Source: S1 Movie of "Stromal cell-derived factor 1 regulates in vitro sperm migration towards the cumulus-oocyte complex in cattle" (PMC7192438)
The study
The authors test whether SDF1 (CXCL12), a chemokine whose receptor is CXCR4, acts on bull sperm. They use frozen-thawed semen from Japanese Black cattle, migration assays, motility analysis and live imaging.

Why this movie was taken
It is a representative example of live imaging of sperm in a chemotaxis slide (ibidi µ-Slide), where two reservoirs are joined by a narrow observation area. The left reservoir held medium (BGM-1) alone and the right reservoir held medium with 1 ng/ml SDF1, so the concentration is higher on the right. Sperm at about 1 × 10^7 cells/ml were added to the observation area. Single greyscale transmitted-light view from an inverted microscope; no fluorescent marker is described for this assay. Sperm were recorded for 5 min in the experiment; the time span of this clip, the frame interval and the scale are not given, and no clock or scale bar is visible in the first and last frames. The paper does not say what the dark vertical band at the right edge is.

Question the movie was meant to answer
How do sperm swim in an SDF1 gradient, in terms of their path, direction and flagellar shape?

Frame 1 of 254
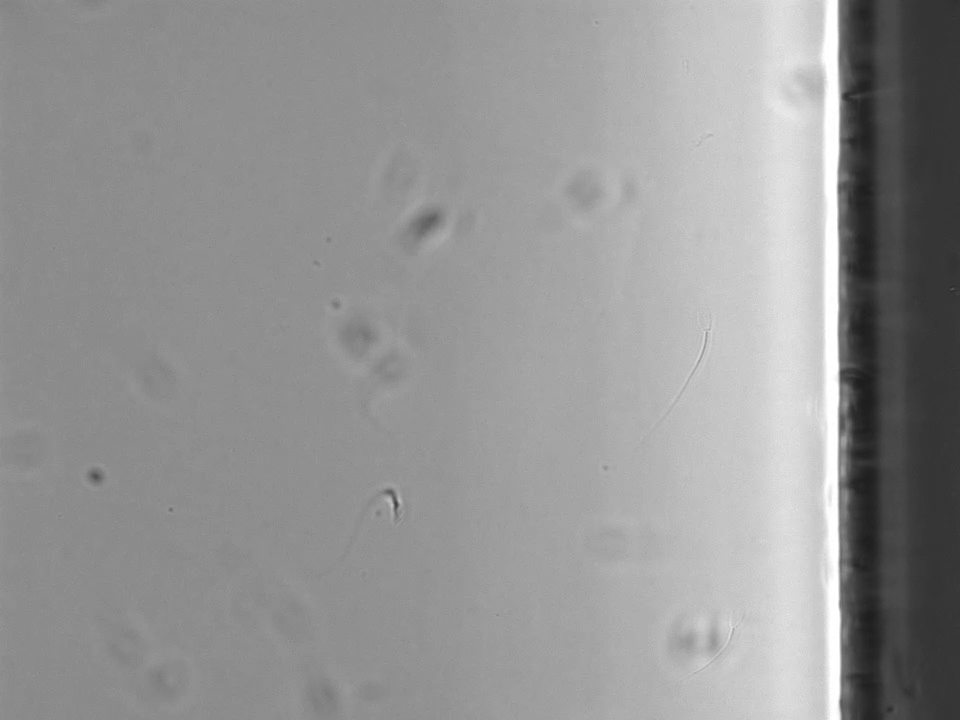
Bull sperm are being tested here as gradient-sensing swimmers. Each cell has a flat, paddle-shaped head carrying the DNA, a midpiece wrapped in mitochondria, and a long flagellum. Dynein motors slide the axoneme's microtubules to bend the flagellum, and calcium shapes the waveform: symmetric beats drive fairly straight swimming, whereas asymmetric, high-amplitude beats turn the cell. If SDF1 acts through CXCR4, a G-protein-coupled receptor, it could alter beating, probably via calcium, and so bias turns toward the SDF1 reservoir on the right. Changed speed or turning without such a bias would be chemokinesis, not chemotaxis.

At this moment the sperm are sparse and spread through the depth of the chamber, with no obvious crowding toward the SDF1 side. Most appear only as blurred heads above or below the focal plane. One sperm near focus is sharply hooked at its front end, with a faint tail trailing behind, which could be a strong bend near the neck or a head seen edge-on. Nearer the dark band, two curved filaments are largely intact sperm, each with a faint, flat head, a thicker midpiece and a thinning tail. A single frame cannot show which cells are motile, or whether the gradient has formed.

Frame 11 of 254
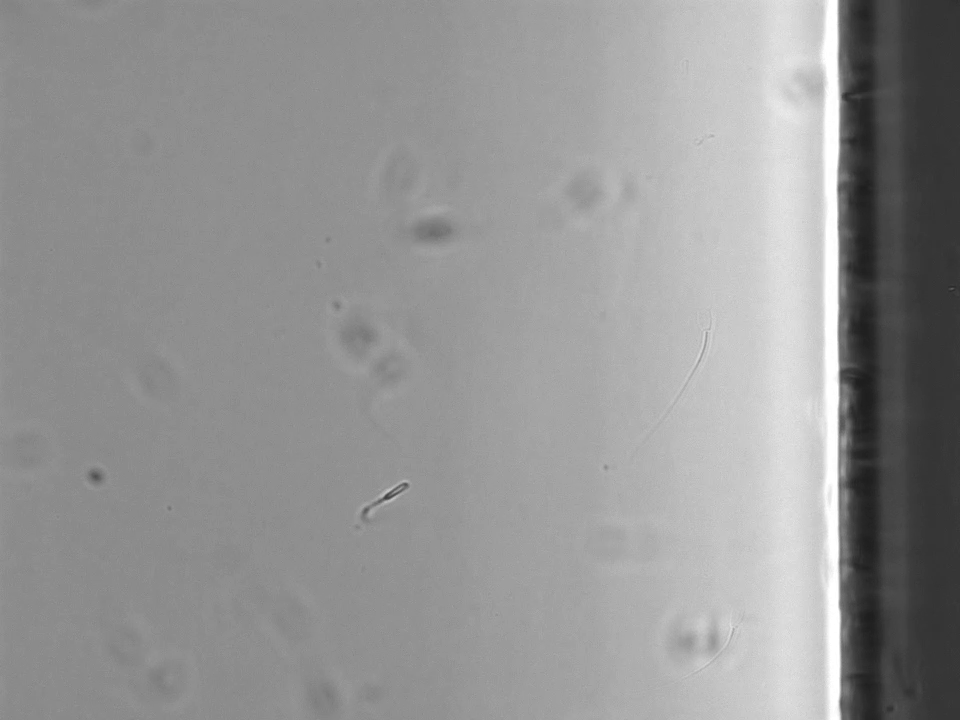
One sperm is beating vigorously but making almost no headway. Its head points in turn away from, up toward and across the gradient, while the cell stays in about the same spot. Its flagellum passes through a deep U-shaped bend and a broad arc. The cell also seems to roll and tilt through depth, its head looking broad, then thin, and at one moment the whole cell is nearly end-on. The hook in the first frame was therefore a passing posture of a live cell.

Such large bends need active dynein and ATP. They resemble hyperactivation, which in mammalian sperm is driven by calcium entry through CatSper. SDF1 could be promoting this, but freeze-thaw damage or a tail stuck to the slide could also make a sperm thrash in place.

The blurred sperm nearest the top of its group turns slowly and steadily, perhaps loosely attached. The other cells, including the two sperm by the dark band, stay put, with no beat visible in those two. Small loose particles near the thrashing cell barely shift, so bulk flow is not moving it. No migration toward SDF1 is visible yet.

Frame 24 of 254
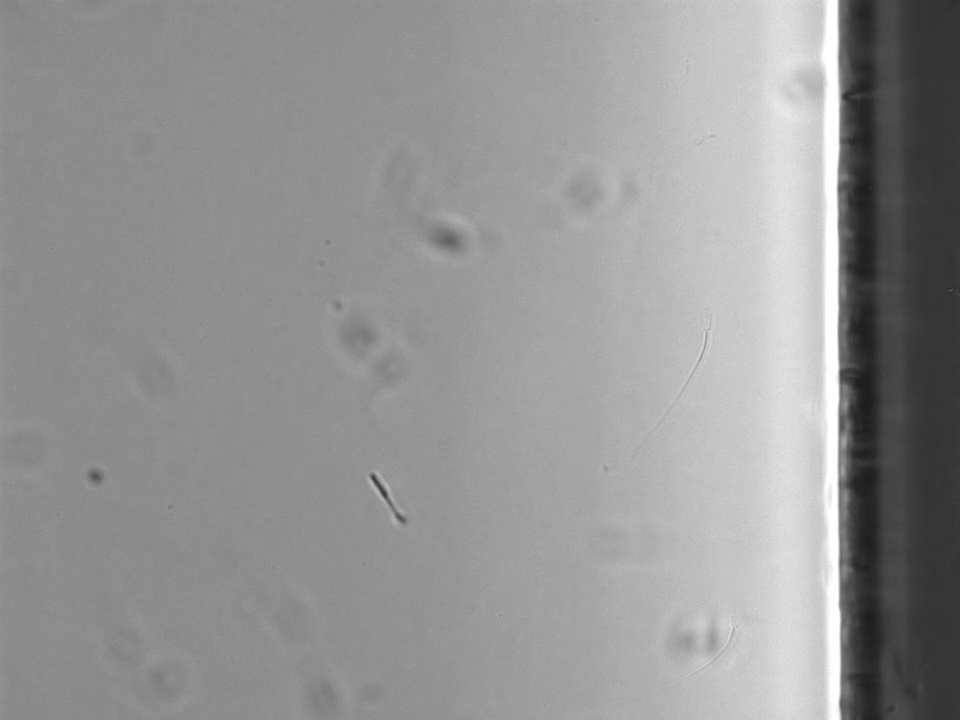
The tumbling sperm keeps spending its beat on reorientation rather than progress, and the reorientation is regular. Its head points across the gradient, toward SDF1, back across and then away, swinging roughly a quarter-turn anticlockwise from one view to the next through most of this stretch, while the cell stays within about its own length. Repeated foreshortening suggests rotation in three dimensions, as expected if a strongly bent flagellum swings the head round. In other work, bovine sperm that beat asymmetrically without rolling swim in circles (PMC8387022). These views could alias a faster rotation and do not resolve the beat, so neither the true rate nor waveform asymmetry can be judged. The turns show no lasting bias toward SDF1, and a tethered cell could look the same.

The blurred sperm above it rotates smoothly by perhaps 30°, with only a slight shift toward the SDF1 side, too small to call migration.

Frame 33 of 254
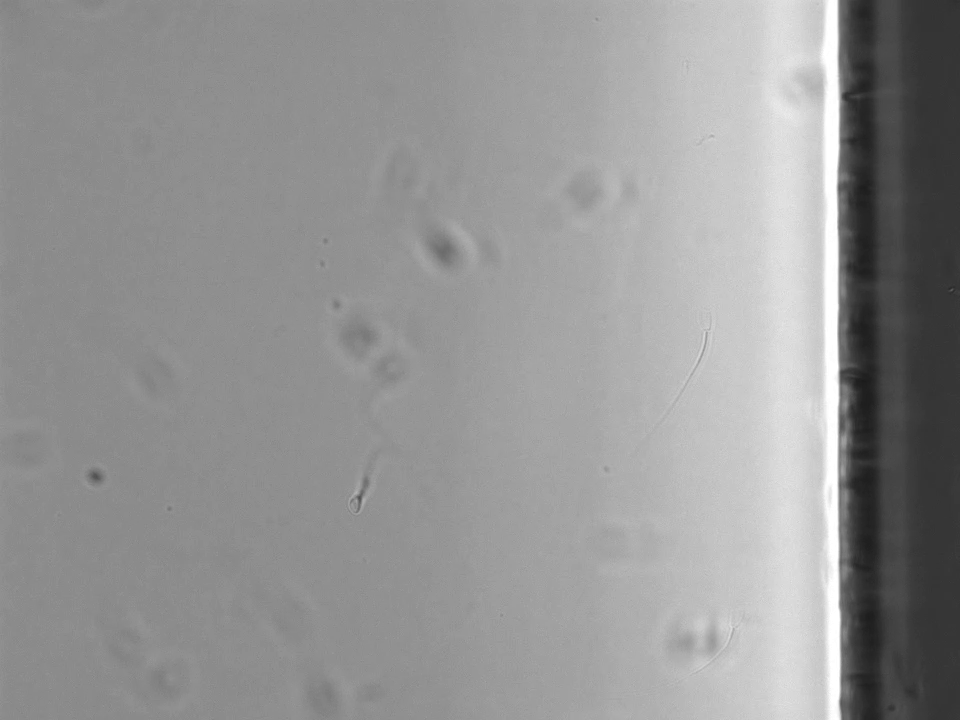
The tumbling sperm is actively switching its flagellum between a sharply folded and a more extended shape. Partway through, the midpiece rises from the head while a faint distal tail runs off at a steep angle, almost a hairpin. By the current frame the head lies broad-face to us, pointing obliquely away from the SDF1 side, with the tail trailing behind. A permanently bent tail, a common freeze-thaw or osmotic defect, would probably not straighten this much, so dynein-driven bending is the better explanation, although tilt exaggerates the change.

The head also sweeps through roughly its visible head-and-midpiece length, which argues against a head firmly stuck to the slide; a tail tether remains possible. The cell ends slightly farther from SDF1, but one small shift amid continuing reversals is no evidence of avoidance.

The blurred sperm above keeps rotating smoothly the same way, without advancing toward SDF1, as expected of slow pivoting. Its neighbours stay put.

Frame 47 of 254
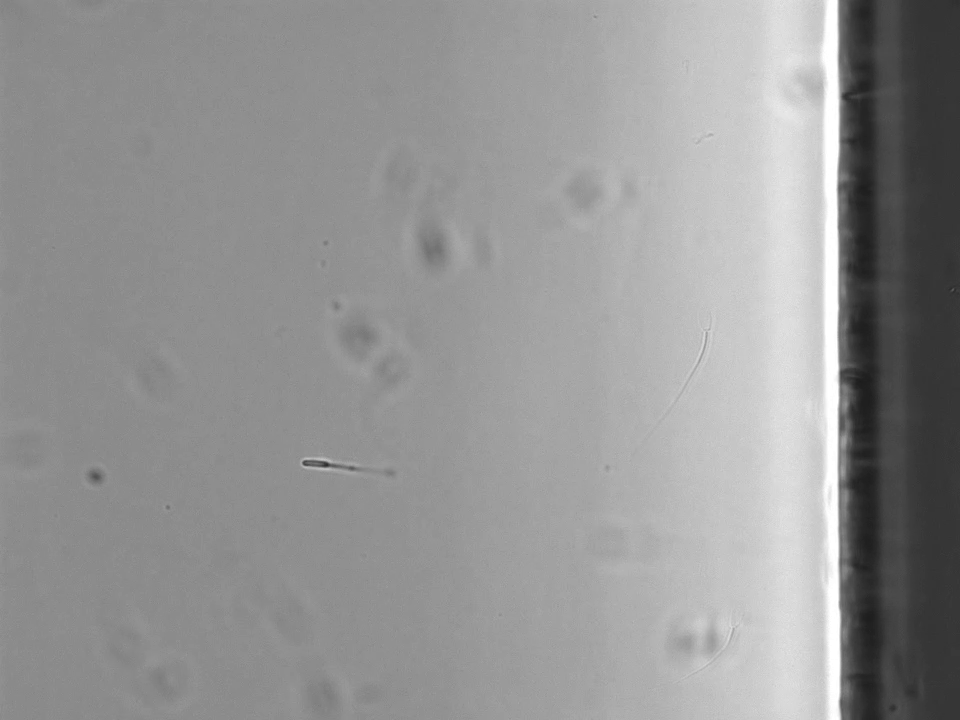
The beating sperm still reorients repeatedly, but it has now moved a modest distance away from SDF1. Its paddle-like head first points obliquely toward the SDF1 side, and the cell then shortens steeply as it tilts through depth. Next the head points away with the flagellum in an open curve, and after one more foreshortening the cell lies almost level, facing the low-SDF1 side. The midpiece and the visible flagellum are nearly straight, which further weakens the case for a fixed bend, although most of the tail is probably out of focus.

The head ends about two head-lengths farther from SDF1. Thrust between turns could do this, but a tail-tethered cell could swing as far. One cell moving this way gives no support for attraction, and cannot show repulsion.

The blurred sperm above keeps turning, now nearly perpendicular to the gradient, while shifting slightly away from SDF1. That reverses its earlier drift, as slow pivoting would. The other sperm remain still.

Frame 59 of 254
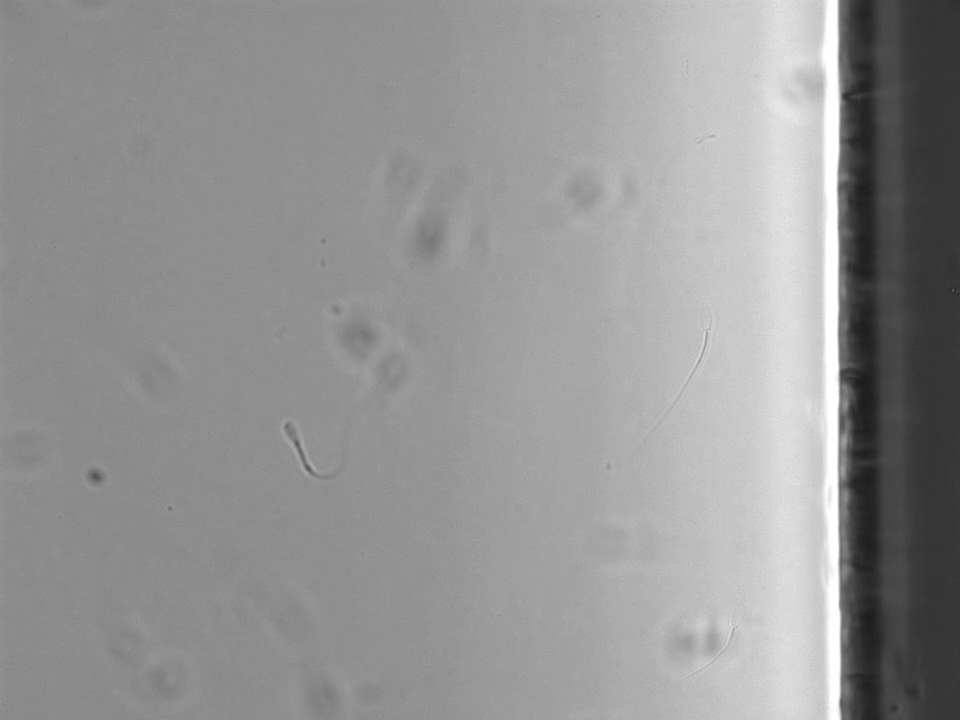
The beating sperm is now repeatedly making a deep bend just behind its midpiece, folding the rest of the flagellum back on itself. The head points toward SDF1, then across the gradient; after a nearly end-on tumble it points away, and it ends pointing across and away. The flagellum first hooks under the midpiece, later makes a hairpin, then a wider U. The apparent side of the bend flips between the last two postures, so either the beat reversed or the cell rolled over.

A bend at this site also suggests a distal midpiece reflex, a known cold- or osmotic-shock defect in bull sperm. A rigid one is unlikely, because the flagellum previously extended straight well beyond this site, which tilt could not fake. Dynein is probably bending it, perhaps in a weakened region.

Turning still dominates, but it is not quite in place. The cell as a whole drifts about one and a half head-lengths farther from SDF1 and nearly as far across the gradient, continuing its recent drift, so some net thrust probably survives the rotation. The blurred sperm above rotates past perpendicular with little travel; the others stay put.

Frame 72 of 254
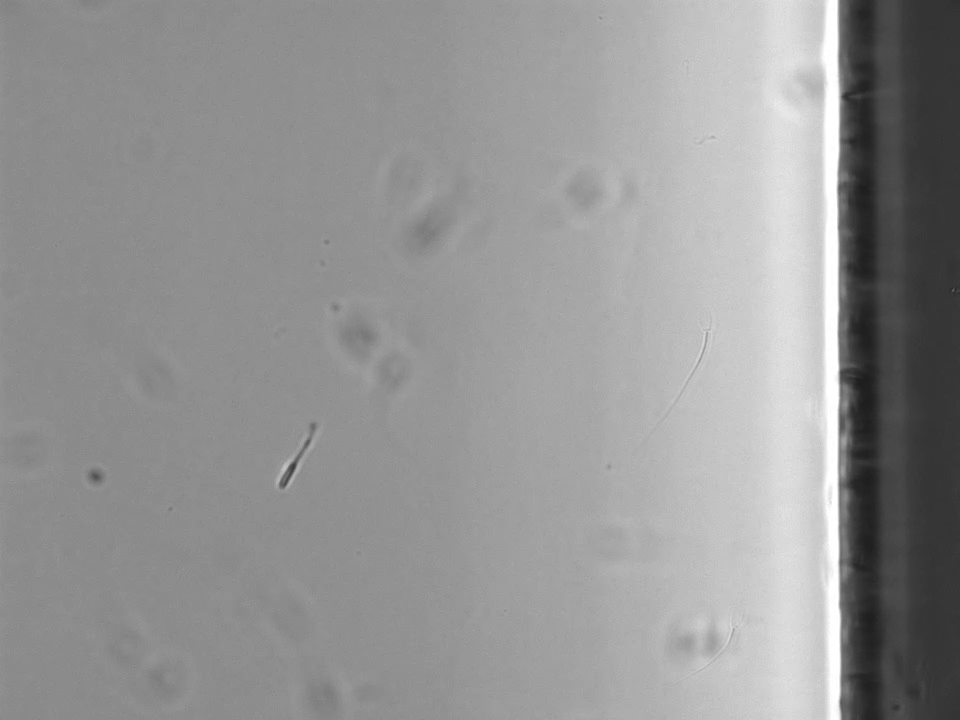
The beating sperm goes through another cycle of folding, extension and foreshortening, and its excursion away from SDF1 does not last. The flagellum first doubles back in a tight hairpin, its distal part running alongside the head and midpiece. After a tilt through depth it opens into a long, gentle curve trailing behind a head that faces away from SDF1. That opening is further evidence against a rigid distal midpiece reflex; dynein sliding probably makes and releases the bend, though cell rotation exaggerates the change.

The extended posture brings the head to its farthest point from SDF1, but the cell then shortens again and drops back. The head ends at about its starting position along the gradient, displaced mainly across it. This fits out-and-back swinging better than sustained swimming away. The distal tail also changes direction widely, so it is not stuck along its length, but a tether at the unseen tip remains possible.

The blurred sperm above keeps pivoting the same way without advancing; the others remain still.

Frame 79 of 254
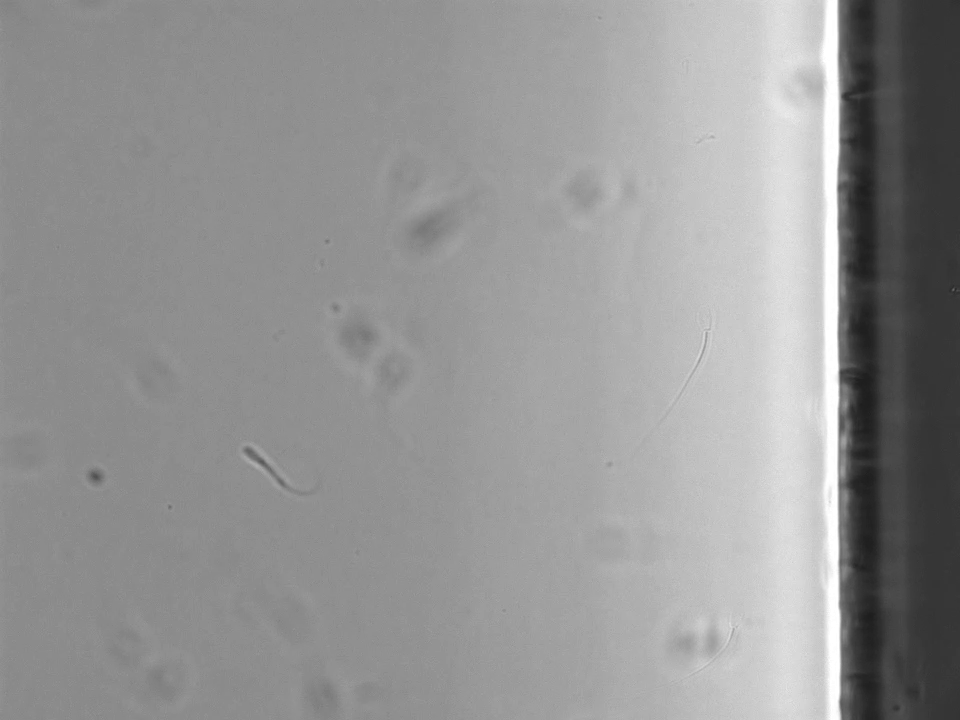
The beating sperm keeps putting its flagellar work into turning rather than travel. Its head, first pointing across and away from the gradient, tips almost end-on and swings to the opposite side. It then points away from SDF1 while the flagellum breaks sharply downward just behind the midpiece. After another turn and end-on tilt, that bend has opened into a smooth arc trailing a head that still faces the low-SDF1 side. This release again favours active dynein-driven bending over a locked tail, though rolling changes the apparent shape.

The head finishes about a head-length farther from SDF1, but much of that is posture: between the two end-on views the cell shifts only about half a head-length. Such drift could come from weak net thrust or a loose tether, and does not show repulsion.

The blurred sperm above turns perhaps another 20° in the same direction while holding position, still consistent with pivoting. The other sperm stay put.

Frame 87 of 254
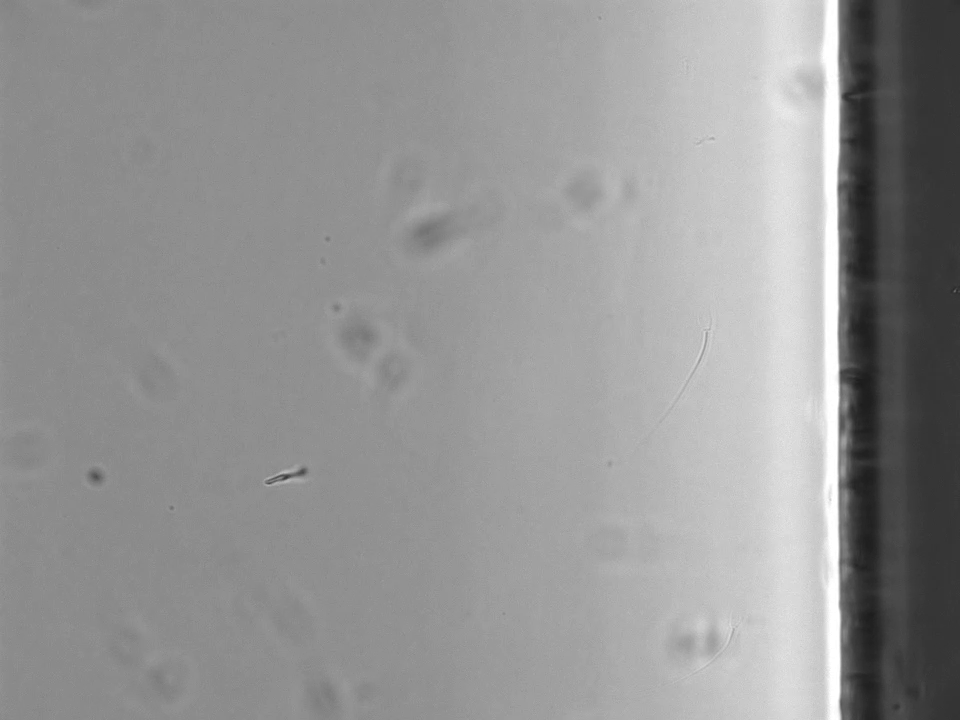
The beating sperm briefly straightens and then goes back to turning through depth, which cancels its recent drift away from SDF1. Early on, its flagellum trails in one long, shallow curve behind a head facing the low-SDF1 side. The cell then foreshortens and its head points toward SDF1, away and across, before going round the same circuit again to face away, with a sharp bend behind the midpiece in one view.

The head comes back to a similar heading about every four views, always in the same rotational sense, which suggests a repeated gyration, probably from an asymmetric beat turning the whole cell. The true rate may be faster than these views resolve. The head ends more than a head-length nearer SDF1 than in its extended posture. This reversal fits turning about a limited region, free or loosely tethered, better than attraction or repulsion.

The blurred sperm above turns slightly closer to the gradient axis, its faint probable tail on the SDF1 side, without advancing. The others stay put.

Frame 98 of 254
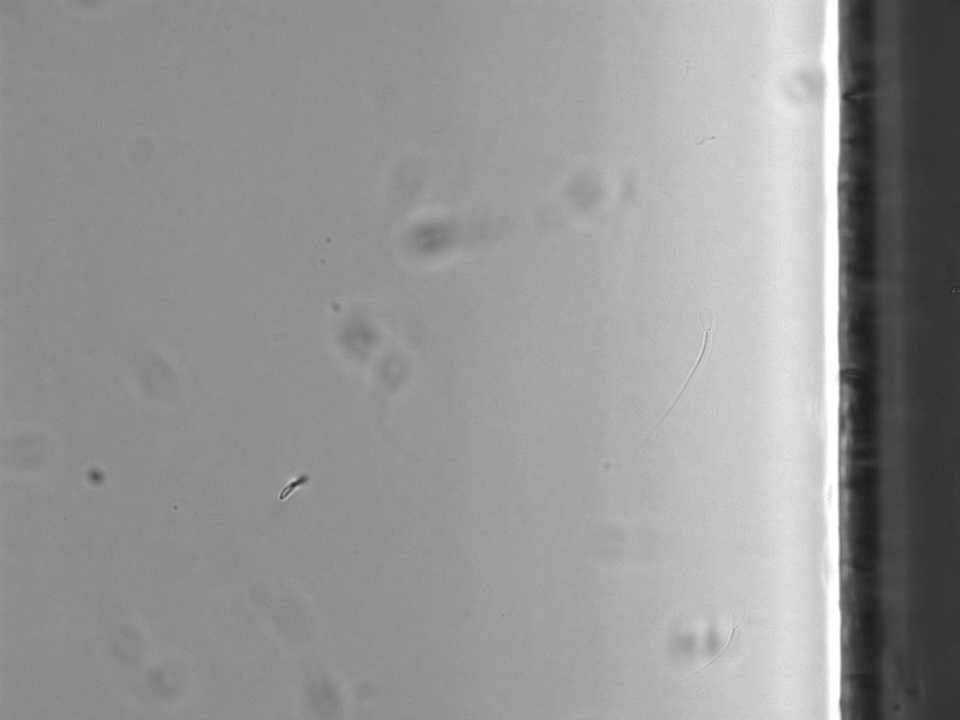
The beating sperm still turns without gaining on SDF1. With its flagellum extended almost straight behind, its head briefly points toward SDF1, but then points away with the tail curling up on the SDF1 side. It turns back toward SDF1, foreshortens into a fold, and makes a sharp V-shaped bend behind the midpiece before ending with the head pointing away again. A favourable heading is therefore not held, as attraction would require.

The head and visible tail swap sides about a point within the cell, weakening my earlier suggestion of a short tether at the tail tip, though the unseen distal tail leaves some doubt. Strong dynein-driven bends probably produce torque that rotates the cell while most of the thrust averages out. The head ends about half a head-length nearer SDF1, which is within posture change, but the cell as a whole has crept more than a head-length across the gradient.

The blurred sperm above pivots to lie nearly along the gradient, its probable tail on the SDF1 side. Without advance, that alignment is not chemotaxis. The other heads stay put.

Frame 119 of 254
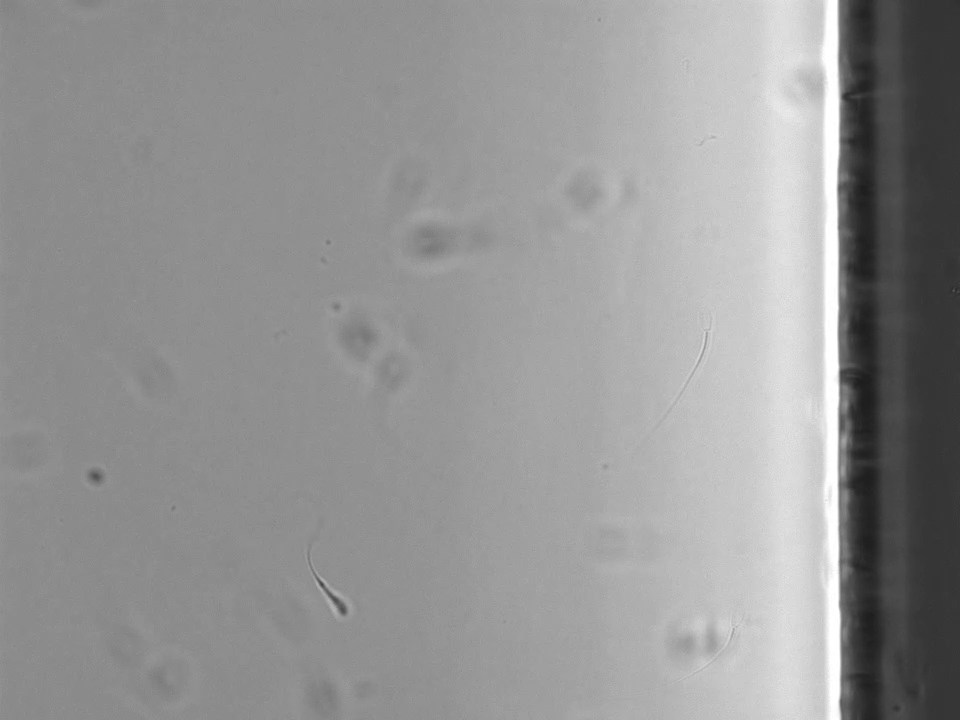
The beating sperm now turns its flagellar work into real progress. At first its head still swings round through all directions, but from about frame 108 the heading stays almost entirely within the sector between across the gradient and toward SDF1. Deep bends behind the midpiece keep recurring between broad arcs and gentler curves, so strong bending has not stopped; what has stopped is the full gyration. The head alternates between broad face and edge, so the cell rolls as it swims. Probably rolling now averages out the one-sided bends, as it does in progressive bovine sperm (PMC8387022), or bends now spread better along the tail.

The head travels roughly six head-lengths, well outside its earlier tumbling area, so a short tether now looks unlikely. If one existed it has let go, as loosely tethered mouse sperm can do spontaneously (PMC4354980). Loose particles shift far less than a head-length, ruling out bulk flow. Most of this path crosses the gradient; the smaller gain toward SDF1 comes mainly in the second half, which is compatible with attraction but far from proof.

The blurred sperm above still pivots without advancing, its probable tail now lying along the gradient.

